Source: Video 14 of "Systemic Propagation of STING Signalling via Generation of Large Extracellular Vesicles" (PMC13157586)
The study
The authors use a Drosophila larval tumour model, eye-antennal disc clones that express oncogenic Ras (RasV12) and lack the polarity gene scribble, to study extracellular vesicles and the signalling in the tumour cells. They knock down candidate genes in the clones by RNAi and film the discs.

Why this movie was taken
It belongs to a set (Videos 9-14) comparing the edges of tumour clones with and without knockdown of different genes. Here the clone is RasV12, scrib-/- with Fak (focal adhesion kinase) RNAi, VDRC line. The disc was dissected 7 days after egg laying and imaged live ex vivo by confocal microscopy. GFP (green) marks the clone cells; unlabelled areas are dark. Single panel, z-projection, printed clock 00:00 to 00:30 (hrs:mins), 31 frames, so about 1 min apart. Scale bar 10 µm. The identification rests on the file's caption; the frames carry no genotype label and fit any of Videos 9-14.

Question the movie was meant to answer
How does the edge of a tumour clone with Fak knocked down behave over 30 minutes, and how much does it move?

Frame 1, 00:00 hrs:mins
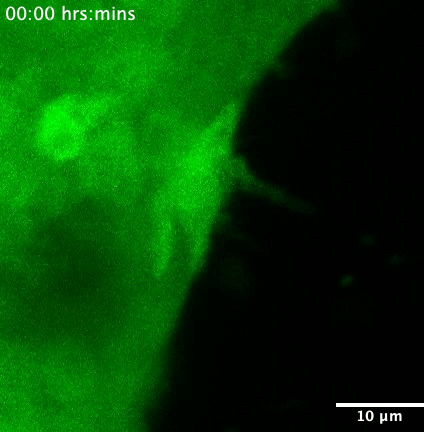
The GFP-labelled tissue is a tumour clone in the fly eye-antennal disc, normally a single-layered epithelium in which Scribble helps maintain apical-basal polarity and restrains growth. Losing scrib disrupts that polarity, and RasV12 keeps growth and survival signalling on; in other work this pairing produces overgrown, invasive masses. Fak normally links integrin adhesions to Src signalling and actin turnover, so its knockdown asks whether the clone margin can still extend protrusions and shift.

At the start, most of the margin is smooth and continuous, with the cells packed behind it too uniformly labelled to separate. One brighter, spindle-shaped cell, roughly 20 µm long, lies along the edge and forks into two processes at one end, a shape suggesting a stretched or motile cell. Next to it, a thin protrusion about 10 µm long reaches beyond the margin, so Fak-depleted cells, if the caption is right, can still have one. Deeper in, a rounded bright cell carries a tapering extension. A few faint GFP specks lie beyond the margin, perhaps shed fragments, large vesicles or parts of processes; the projection cannot tell these apart. The dark side could be unlabelled tissue or medium. One frame cannot show whether anything is moving.

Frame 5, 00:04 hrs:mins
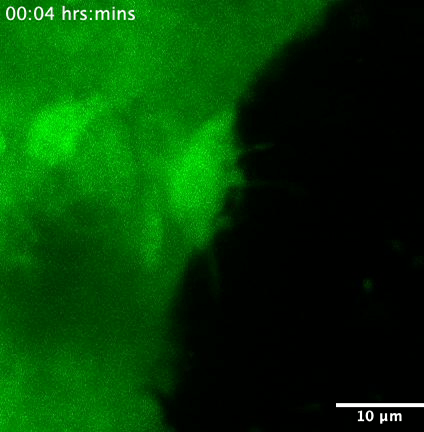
The clone margin is rebuilding its protrusions minute by minute around the bright edge cell, while the main tissue boundary hardly advances. The first thick process shortens and splits by 00:01, sits on a broader, forked base at 00:02, then gives way at 00:03 to a ruffled edge with thin extensions; by 00:04 three faint filaments, roughly 4-7 µm long, reach out. This speed fits actin assembling and disassembling in filopodia and small ruffles, though actin is unlabelled and the projection could miss tilting processes. If the knockdown works, low Fak does not abolish this activity; judging its amount needs the control.

The edge cell shortens from about 19 to 16 µm and becomes plumper, perhaps by contracting or releasing its lower end. The inner prong now looks separate from it, so it may belong to another cell rather than a fork. The outlying specks shift together, about 2-3 µm away from the clone, suggesting drift or a shared attachment rather than new release.

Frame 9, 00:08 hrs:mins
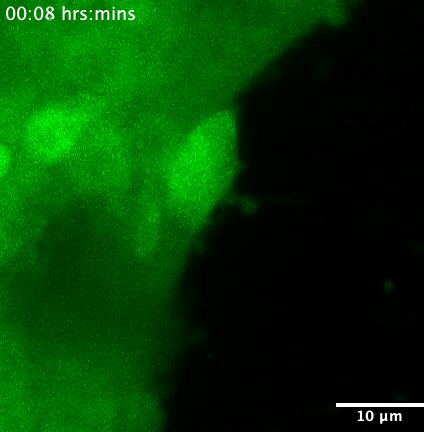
The edge cell keeps exchanging one short-lived protrusion for another while its body draws up, and the clone margin around it stays almost in place. At 00:05 it carries a looped ruffle on its outer flank and a thick process, roughly 5 µm long, at its lower end. By 00:06 the lower process is gone and the flank bears stubby lobes; at 00:07 a broad lobe lies lower down. By 00:08 the flank is nearly smooth, leaving a thin stalk with a small knob and a faint filament beyond. None lasts more than a minute or two, as if the protrusions fail to gain stable adhesion. The knob could be a swollen tip, a retracting remnant or a budding vesicle; it has not detached.

The cell shortens further, to about 14 µm, and widens as its lower end retracts, probably through cortical contraction or loss of anchorage there. The brightest outlying speck drifts steadily outward at about 0.6 µm/min, strengthening the case for drift rather than fresh release.

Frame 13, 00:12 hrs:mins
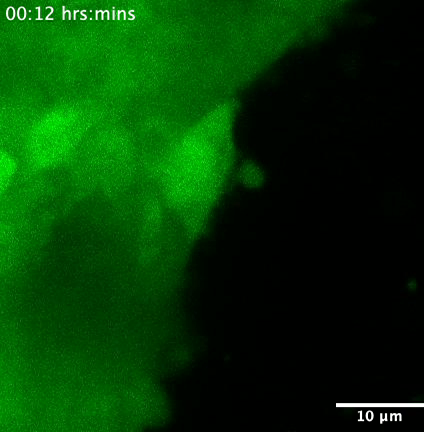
The edge cell turns from thin, short-lived processes to a rounded, bleb-like bulge, while its body stretches out again. The stalked knob is drawn up against the flank at 00:09 and gone at 00:10, so it was probably retracted, though it could have left the imaged volume. A broad lobe then pushes out from the same flank at 00:11, and by 00:12 a smooth GFP-filled ball about 3 µm wide sits just outside the cell, seemingly joined by a faint neck. Its roundness and growth within a minute fit cytoplasm pushed out by cortical pressure where membrane loosens from actin. A large vesicle pinching off is the alternative; this frame cannot show whether it separates.

The cell lengthens from about 14 to 16-17 µm and its ends taper, so its earlier shortening was reversible rather than steady rounding up. The edge cell is not alone in bulging: farther down the lower margin a faint, broad lobe stands about 2-3 µm beyond the starting outline by 00:12. Elsewhere the margin barely advances, and two outlying specks keep drifting outward at about 0.5-0.7 µm/min.

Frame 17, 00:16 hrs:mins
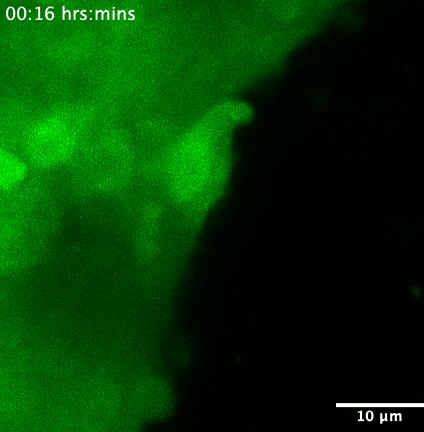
The edge cell stops bulging from its flank and pushes repeatedly from its upper tip instead, still without carrying the clone forward. The 3 µm ball is gone by 00:13, leaving a small pointed bump where it had been attached, and no free ball appears nearby. This favours a bleb pulled back by a reassembled actin cortex, although release out of the imaged volume within that minute remains possible.

At 00:14 the upper tip extends a short hooked process. It vanishes by 00:15, and a thicker, blunt hook about 2-3 µm long stands in the same place by 00:16. Reuse of one site suggests a local weak or active patch of cortex, but the pushes do not anchor. Whether low Fak causes that cannot be judged without the control.

The lower end narrows and dims, perhaps because cytoplasm moves upward or the tail tilts away. The outlying specks drift more slowly, about 0.2-0.3 µm/min, so their motion is less steady than it first seemed.

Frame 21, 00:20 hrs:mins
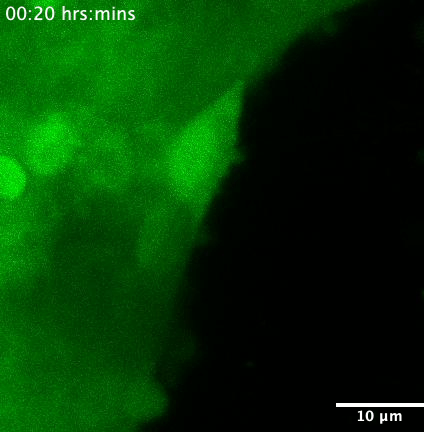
The edge cell keeps making and losing protrusions within a minute or two, but it is now also sliding along the clone margin. The hooked tip is gone by 00:17, when the flank instead pulls into a sharp spike, with a concave edge between it and the upper tip. Such arcs can form when cortical tension acts between two held points, so the spike may have been briefly attached, but it is gone by 00:18.

That minute a rounded bulge, about 2-3 µm wide, sits against the upper tip within about 1 µm of where the hook had been, then disappears by 00:19. Its return to this site supports a locally weak cortex and repeated blebbing, though release cannot be excluded. By 00:20 only a small flank stub remains. The upper tip has reached about 2 µm farther along the margin since 00:16, and the bright cell body has followed by about 1 µm, so the cell is not simply stretching at one end; its length is about 16-17 µm.

Deeper in, the rounded cell loses its tapering extension, while a second, brighter cell has moved about 3 µm into view from beyond the imaged area since 00:04. Shape change and movement are therefore not confined to the margin. The clone boundary still shows no clear advance, and the brightest outlying speck drifts out of view.

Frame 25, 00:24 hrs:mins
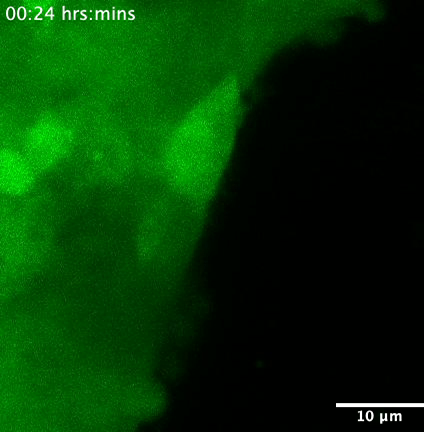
The edge cell blebs again near its upper tip and goes on sliding along the margin, its lower end drawing in as its upper end advances. By 00:21 the flank has pushed out a small branched ruffle with a thin filament and a knob below it. Both are gone at 00:22, when a round, bright ball about 3 µm wide caps the tip. It disappears by 00:23, leaving the tip tapered. Two rounded bulges four minutes apart and only about 1-2 µm from each other strengthen the case for local cortical weakness, followed by actin repair and retraction, though neither retraction nor release was caught directly.

The cell stays about 16 µm long, while both its ends and its bright core shift about 1 µm along the margin since 00:20. That fits movement of the whole cell better than a cycle of stretching and shortening; nearby cells also shift the same way, so neighbours may be rearranging with it. By 00:24 its outer flank is smooth. Farther along the upper margin, low lobes grow outward, reaching about 5 µm beyond the starting outline by 00:24, the clearest local extension there so far; whether it persists is unknown. Deeper in, the two brightest cells become more angular and now touch. With the brightest speck out of view, a fainter one beyond the lower margin keeps drifting outward at about 0.3 µm/min.

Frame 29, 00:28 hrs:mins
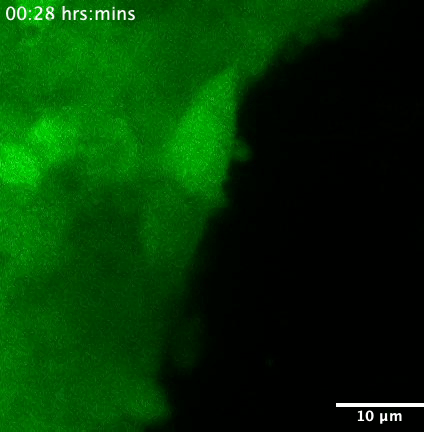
The edge cell still cycles through blebs and small ruffles, and does so at more than one place along its outer flank. At 00:25 a round ball about 2 µm wide sits just off the flank below the upper tip, with lobes farther down; by 00:26 all are gone and the flank is smooth. At 00:27 a faint bump rises within about 1 µm of where that ball sat, which is also where the bulge of 00:18 stood, although the cell's tip has since slid past. The favoured spot therefore stays with that stretch of the margin rather than with the cell's tip. It may be a place where the cell surface is less supported by its neighbours, or where the margin's inward bend helps membrane detach; in chemotaxing Dictyostelium cells, blebs form preferentially at concave regions [PMC5532237].

By 00:28 the bump is replaced by a short-necked bulge midway down the flank, with a small point at the lower end, so this is not the only place that can bleb. The ball's loss still fits either retraction or release.

The cell body stays about 16 µm long as it keeps moving along the margin. The upper margin's outward lobe, still extended at 00:26, has receded by 00:27, so that extension did not persist. The faint lobe on the lower margin broadens, but the clone as a whole makes no clear advance. The remaining outlying speck continues outward at about 0.3 µm/min.

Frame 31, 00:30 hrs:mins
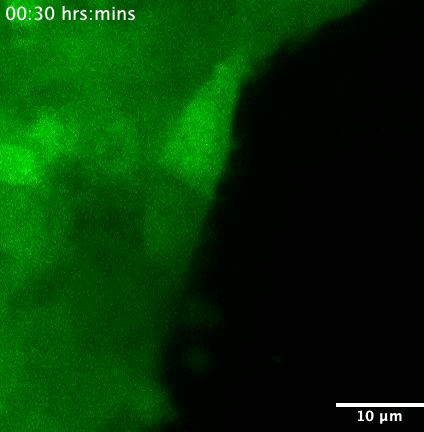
The edge cell withdraws its latest bulge and ends the recording with an almost smooth outer flank. The short-necked bulge of 00:28 shrinks by 00:29 to a small, irregular remnant in the same place, leaving only a slight bump by 00:30. Catching this intermediate favours retraction for this bleb, probably by actomyosin reassembling beneath its membrane, though loss of part of it cannot be excluded. The body stays near 16 µm long, while its upper end narrows and draws out along the margin.

The faint lobe beside the lower margin resolves by 00:30 into a diffuse patch and a rounded body about 2-3 µm wide, with a dark gap toward the clone. This could be a released bleb or large vesicle, or a bulge whose neck is too dim to see.

Over 30 minutes, the clone margin remodels locally without net advance, yet the edge cell itself has slid along it: its bright core has moved about 4 µm, its upper tip 4-5 µm and its lower end 7-8 µm in the same direction. Movement of a cell along the margin and outward movement of the clone are thus separate here; attributing either to Fak loss needs the control.

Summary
The movie shows part of the GFP-labelled clone margin, where cells make short-lived protrusions without net advance of the clone. RasV12 with scrib loss should favour growth and disturb polarity; Fak knockdown should weaken integrin-linked signalling. None of these is visible directly.

At 00:00 an edge cell about 20 µm long lies beside a thin 10 µm protrusion. Through 00:10 it mainly exchanges ruffles, thin processes and knobs. From 00:11 rounded bulges become prominent: a 3 µm ball at 00:12, bulges near its upper tip at 00:18 and 00:22, and others on its flank at 00:25 and 00:28. Most vanish within a minute or two; about a minute is also a characteristic bleb cycle in other cells [PMC4632591]. The last shrinks through 00:29, favouring retraction. Such bulges probably form where cortical pressure pushes membrane off actin, which then reassembles.

The cell shortens to about 14-15 µm by 00:08, mostly by drawing in its lower end. Afterwards it stays at about 15-17 µm while the whole cell slides along the margin.

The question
Partly answered. This edge is locally very active but the clone does not advance. Between 00:00 and 00:30 the ends of the visible margin shift outward by about 2-2.5 µm, the stretch around and below the edge cell draws in by about 1-1.5 µm, and the average position changes by less than 1 µm. An upper lobe reaches about 5-6 µm at 00:24-00:26 and recedes.

The paper's other edge movies give a limited comparison. The edge with no knockdown (Video 9) carries long, curved processes that persist for 20 minutes or more, and its outline is rearranged less than half as fast from minute to minute (about 0.2 against 0.5 µm/min). The other Fak RNAi line (Video 13) has a nearly smooth edge that rearranges about as little as the control. The frequent blebs here are therefore not shared by both Fak lines, and this clone gives no sign that Fak knockdown quiets the edge. Short-lived rather than persistent processes would fit weak adhesion, but one field per genotype cannot establish that.

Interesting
The edge cell moves along the margin: its core and upper tip by about 4 µm and its lower end by 7-8 µm. Tissue nearer the lower margin shifts by less than 1 µm net, so this is not whole-field drift. Because the core moves, tail release alone does not explain it. Nearby cells shift 1-2.5 µm the same way, so it may crawl or be carried by local rearrangement. I am fairly sure of the displacement, unsure of the cause. Tracking nuclei with membrane and basement-membrane markers would test this.

Bulges at 00:14, 00:16, 00:18, 00:22, 00:25 and 00:27 arise within about 1-2 µm of one spot on the margin, while the cell's tip slides more than 3 µm past it. The site may be set by the bend in the margin or by missing support from neighbours. Confidence is moderate. Imaging F-actin and myosin every few seconds would show whether the cortex is weak there.

The blebs themselves are notable because, in drug-treated human endothelial cells, FAK knockdown or inhibition reduces blebbing [PMC7339229]. Here knockdown may be incomplete, or blebbing may not need Fak. Checking Fak levels in the clone and inhibiting Rho kinase would separate these.

Several GFP specks drift outward at about 0.2-0.7 µm/min, slowing after about 00:12, and a 2-3 µm body lies beyond the lower margin at 00:30. A very faint body beyond the upper margin, seen from 00:08 to 00:17, moves back and forth with no net outward drift, so one uniform flow does not explain everything. They could be large vesicles, fragments or attached processes. A membrane marker and fast z-stacks would show necks or detachment, and inert beads would reveal medium flow.

